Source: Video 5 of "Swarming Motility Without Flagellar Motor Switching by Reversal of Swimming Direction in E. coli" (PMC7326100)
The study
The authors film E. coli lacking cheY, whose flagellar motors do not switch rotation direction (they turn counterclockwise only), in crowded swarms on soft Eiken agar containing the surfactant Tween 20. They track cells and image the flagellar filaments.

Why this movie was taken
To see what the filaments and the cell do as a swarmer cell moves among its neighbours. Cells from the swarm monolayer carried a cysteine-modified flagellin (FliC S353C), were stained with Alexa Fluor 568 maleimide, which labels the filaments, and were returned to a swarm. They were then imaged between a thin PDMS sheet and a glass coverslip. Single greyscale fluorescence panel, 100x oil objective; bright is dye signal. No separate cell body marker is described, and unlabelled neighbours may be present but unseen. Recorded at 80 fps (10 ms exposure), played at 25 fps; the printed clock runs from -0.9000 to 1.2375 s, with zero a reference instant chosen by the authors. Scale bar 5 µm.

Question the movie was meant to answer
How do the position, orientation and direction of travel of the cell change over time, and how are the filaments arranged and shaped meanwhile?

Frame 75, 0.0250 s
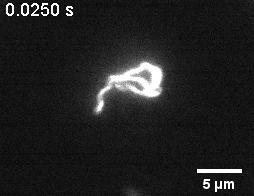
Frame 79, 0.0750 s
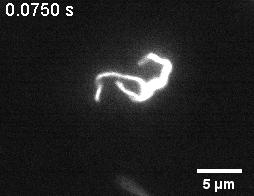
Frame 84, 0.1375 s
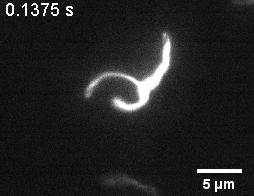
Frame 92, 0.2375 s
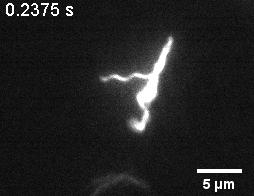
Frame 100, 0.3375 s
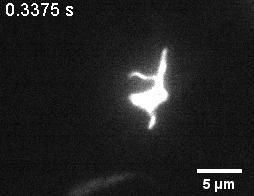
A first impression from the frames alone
A repeated loop, release and unfurl sequence relocates filaments three times. Seen: a closed loop or arc opens beside the body, one end pulls free, and the resulting hook uncurls into a nearly straight shaft on a new axis. The three episodes take about 0.14, 0.125 and 0.11 s by the clock. Inference: this may be one mechanical pathway. Filaments pressing toward the body slip forward, buckle into a loop, then release and drive themselves straight. The notes describe each episode but not the shared sequence or similar duration.

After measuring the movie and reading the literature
Bacterial tail bundles arch, unhook and straighten
In one stalled swarming bacterium, a bundle of tail filaments three times bowed into an arch whose tip seemed caught, came loose and straightened in about a twentieth of a second, twice turning one way and once the other, so the steady one-way rolling described in the paper may not be the whole story.

A swarming E. coli cell that cannot reverse its motors must still move its filaments from one end to the other when blocked. The first reader saw a repeated motion in Movie S5: a loop opens, an end pulls free, and the hook straightens. The frames bear this out three times in this one cell, at about frames 73-85, 104-114 and 140-150. Gaps open before each tip release, and no frames are repeated.

Traced by hand-placed ends, the bend falls from 168 to 31 degrees, 139 to 1 and 125 to 4. The fast part has medians of 53, 52 and 42 ms, with ranges of about 33-62 ms. The reader's 0.11-0.14 s depend on the end frames chosen. A fourth, thinner arm straightens in about 60 ms, with an erratic trace. A fifth, the lower hook of the first episode, does the opposite: its bend grows from 51 to about 100 degrees, and it is still hooked at frames 93-94. The count is therefore three of five cleanly.

Beyond this cell the evidence is thin. The swimming cell in S7 has one milder loop that frees; the swarmer in S4 has no large hook.

The paper prints stills of the first two episodes in Fig. 3 and explains filament movement as clockwise rolling about the root near a surface. One sense does not cover what is seen: episodes one and two sweep clockwise and the third counterclockwise, and in frames 80-87 two arms sweep oppositely at once. Walls on both sides could rescue rolling, since depth is unknown.

I favour sub-bundles released when their tips slip free, straightening by recoil and thrust, but this is inference. The decay is too linear for simple exponential recoil in two of three episodes, and my time estimate is too broad to decide. Apparent length falls in two episodes, so tilt or sliding is mixed in. Nothing shows directly that the tip is held. The reader's forward slip and buckling is not shown. Depth-resolved imaging and changes of viscosity in many cells would be needed.

The nearest other paper that I opened, on locked hooks, has similar timing but needs motor switching and shows far tighter bends. What is left as new is a description of sub-steps and mixed sense in one cell. Bundle opening and filament bending are familiar, so interest is modest.

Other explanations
1. Authors' single-sense rolling about the root (Fig. 6B). For: 2 of 3 episodes sweep clockwise and the overall reversal fits. Against: episode 3's chord goes 23 to 49 deg, counterclockwise, and in f80-87 the upper arm goes clockwise (96 to 69 deg) while the lower goes counterclockwise (155 to 206 deg). The lower arm was not straightening then, so its sweep shows mixed senses but not recoil. Escape: arms near glass and near PDMS could roll oppositely; depth is not recorded. About 0.25 as main cause.
2. Projection: unrelated strands crossing, or tilt out of plane. For: single plane, saturated core, apparent length falls in 2 of 3. Against: each arch and tip is followed from frame to frame. About 0.2 for any one loop.
3. Motor-driven or thrust-driven straightening at near constant rate. For: decay shape in 2 of 3. Against: nothing decisive. About 0.25, and may act with recoil.
4. Motor switching or polymorphic change. Against: no cheY; the thin side filament shows normal-looking waves after straightening. Its width was uninformative. About 0.05.
5. Locked-hook flip (PMC5703839). Against: escapes there follow CCW-to-CW switching (84 of 86), with rotation stopped and bends of 0.4 um radius versus 2-3 um here. About 0.05.
6. Pull by unlabelled neighbours: not testable; about 0.15 as a contributor.
7. Coincidence or choice of frames for the similar times: a real risk with n = 3 in one cell and a slow lower hook. The probabilities overlap because causes can combine.

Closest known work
Nearest: PMC7326100 (opened): same cell; filaments roll clockwise from tail to head. Left as new: the sub-steps (arch, tip release, ~50 ms straightening) and the mixed sense, 2 clockwise and 1 counterclockwise.
PMC5703839 (opened, in part): filaments dragged across the cell and strongly bent (radius 0.4 um) in about 0.07 s; same large bend and similar time, but driven by motor switching, hook locking and polymorphic change.
PMC6048115 (opened, passages): theory of hook bending instability gathering filaments behind the cell; not filament arches.
PMC11623706 (opened, passages): closed, partly open and open bundles in swarmers; no loop mechanics.
PMC3747275, PMC7242426, PMC5711944, PMC8291660 (search abstracts only): unbundling, tangling, wrapping, tumbles.
Turner et al. 2010 and Wu et al. 2011, cited by the source, were not opened and could contain similar filament images.

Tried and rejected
Euler-number hole counts were unusable; replaced by filled-hole areas at four thresholds. Exponential fits failed for episodes 2 and 3. The elastic time estimate was too broad to use. Side-filament width was uninformative. Equality of times to 1-3 ms was rejected after jittering seeds. A rule that every hooked arm straightens was rejected because the lower hook did not. Nine of ten searches used; none returned a paper naming loops with caught tips, but the search matches only titles and abstracts.

